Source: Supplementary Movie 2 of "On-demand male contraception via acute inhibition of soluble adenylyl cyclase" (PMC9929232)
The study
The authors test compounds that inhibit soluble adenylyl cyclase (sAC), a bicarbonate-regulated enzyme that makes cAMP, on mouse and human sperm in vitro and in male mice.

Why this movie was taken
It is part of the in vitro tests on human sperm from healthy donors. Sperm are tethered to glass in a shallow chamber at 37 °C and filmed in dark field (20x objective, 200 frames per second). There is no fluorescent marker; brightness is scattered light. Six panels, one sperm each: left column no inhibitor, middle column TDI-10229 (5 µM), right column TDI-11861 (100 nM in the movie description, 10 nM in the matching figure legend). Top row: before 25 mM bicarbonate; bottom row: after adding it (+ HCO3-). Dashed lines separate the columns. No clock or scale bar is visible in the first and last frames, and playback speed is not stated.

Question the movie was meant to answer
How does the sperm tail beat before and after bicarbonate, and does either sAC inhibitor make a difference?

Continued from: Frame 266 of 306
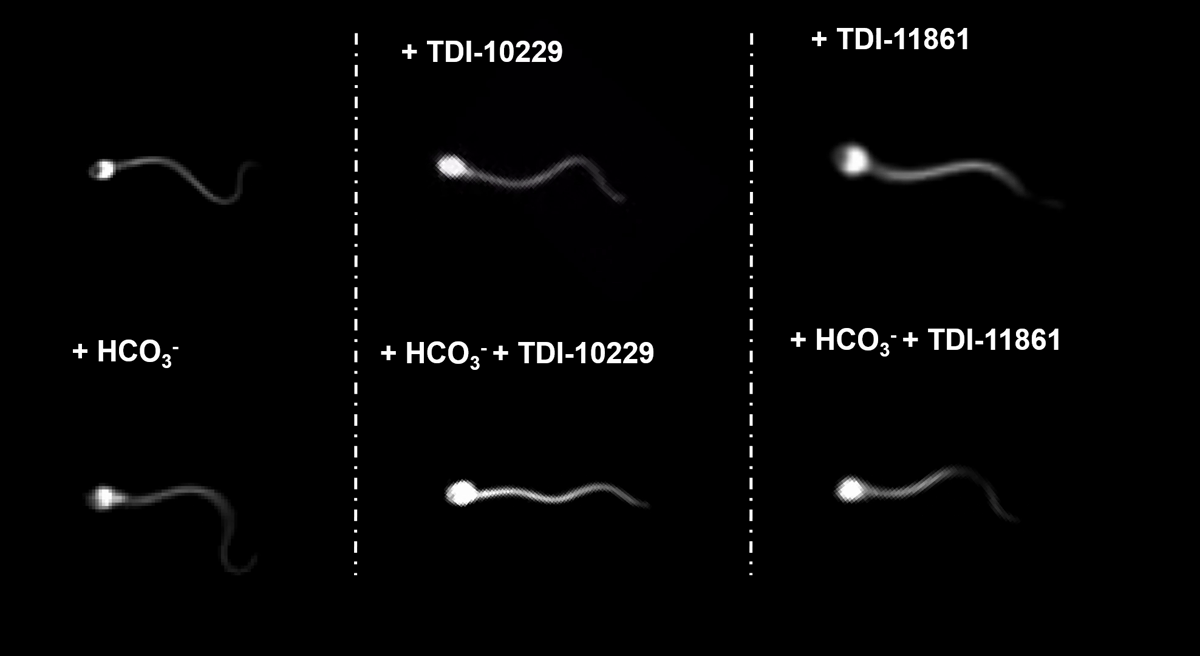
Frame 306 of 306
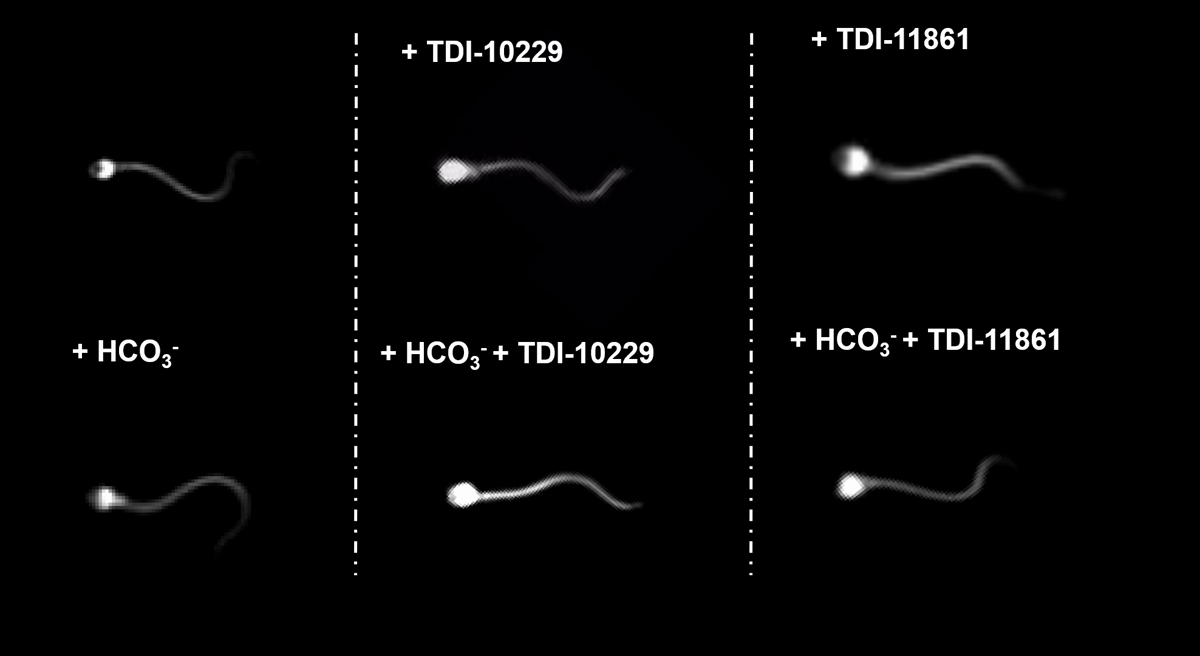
The six axonemes keep beating with bends running base to tip until the recording runs out. The abrupt changes in the last two frames are not waves reversing: the three bicarbonate-treated cells and the TDI-11861-only cell jump back to their opening shapes at frame 305 and the TDI-10229-only cell at frame 306, while the untreated cell is frozen from frame 304. The clips restart only there, so the 304 frames before it are one continuous run, and every cell sustained its beat throughout.

The bicarbonate-only and untreated cells end as they began, both at about six and a half frames per beat. Bends cycle more slowly in both TDI-11861 cells, about eight and a half frames alone and about ten with bicarbonate. The TDI-10229-only cell passes through another edge-on spell near frame 282 and then shows clear bends again, so its rolling persists to the end.

Overall, the clearest difference is the bicarbonate-only cell's wide, curling sweep, almost twice that of the untreated cell and absent from either inhibitor-treated bicarbonate cell. That fits lost sAC-driven cAMP signalling with dynein still working on ATP, but one sperm per condition cannot prove it.

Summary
A sperm tail beats because axonemal dyneins use ATP to slide microtubule doublets, and restrained sliding becomes bends that travel from head to tip. From other work, bicarbonate stimulates sAC, and cAMP then acts through protein kinase A to speed the beat; in human sperm, 15 mM bicarbonate raised it from about 6 to 13 Hz within a minute (PMC2991337).

Here all six cells beat without a stall for 304 frames, with no replayed stretch. The untreated and bicarbonate-only tails kept the same rate throughout, about 47 beats each at 6.5 frames per beat. The bicarbonate-only tail kept a deeper, curling sweep, almost twice as wide as the untreated one.

The kymograph, through the mid-tail of the bicarbonate plus TDI-10229 cell, shows about 36 beats, averaging roughly 8.3 frames each, until the clip restarts at frame 305. All three bicarbonate cells and the TDI-11861-only cell restart there and the TDI-10229-only cell at frame 306; the untreated panel freezes from frame 304.

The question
The movie answers partly. All six tails propagate base-to-tip bends, so neither inhibitor abolished the basal beat. Without inhibitor, bicarbonate goes with much deeper bending (frames 1, 8, 60, 214 and 306) but no change in rate. With bicarbonate, the TDI-10229 cell takes about 8.3 frames per beat and the TDI-11861 cell about 10.2, against 8.6 for TDI-11861 alone, so that pair shows no gain in speed. The TDI-10229-only cell cannot be timed against the others, because its panel repeats about every fifth image. Neither inhibitor-treated bicarbonate cell reaches the wide sweep: relative to cell length, TDI-11861 with bicarbonate matches the untreated cell (and exceeds its own partner), and TDI-10229 with bicarbonate is shallowest. This fits sAC block preventing the bicarbonate response, but one sperm per condition cannot establish a drug effect.

The other five panels skip recorded images in one shared pattern, so their frame counts can be compared. If they hold about 500 images taken at 200 per second, the beats are roughly 19 Hz for both uninhibited cells, 14 to 15 Hz for TDI-11861 alone and TDI-10229 with bicarbonate, and 12 Hz for TDI-11861 with bicarbonate. These are inferred, though tethered human sperm elsewhere beat at about 20 Hz (PMC5680276).

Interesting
First, the TDI-10229-only cell probably rolls. Its tail looks straight, with a bright spot running tipward, near frames 11, 47, 82, 133, 162, 204, 244 and 282, about every 39 frames or five beats, and bends widely between. Its head looks narrowest about every 77 frames, so a full turn may take ten beats. In other work, tethering the head kept the beat plane parallel to the glass (PMC5680276), so this cell is probably held loosely. I am fairly sure of the turning; multifocal imaging would separate rolling from rocking and test whether sAC block affects it.

Second, beat size and duration vary together. The bicarbonate plus TDI-10229 mid-tail swing shrinks around frames 70 to 76, 196, 263 and 294 and recovers between, and its larger swings last longer. The untreated and bicarbonate plus TDI-11861 cells show the same link, so the drug need not cause it. Dynein sliding speed may be limited, so wider bends take longer; changing beat phase or orientation could also contribute. Tracing curvature in 3D in many cells would test it.

Third, bicarbonate may change bend amplitude separately from rate. This is tentative, since the cells could simply differ, or the untreated cell may already have been beating too fast to show an increase. Filming the same sperm before and after bicarbonate, then adding a permeable cAMP analogue under inhibitor, would test it.

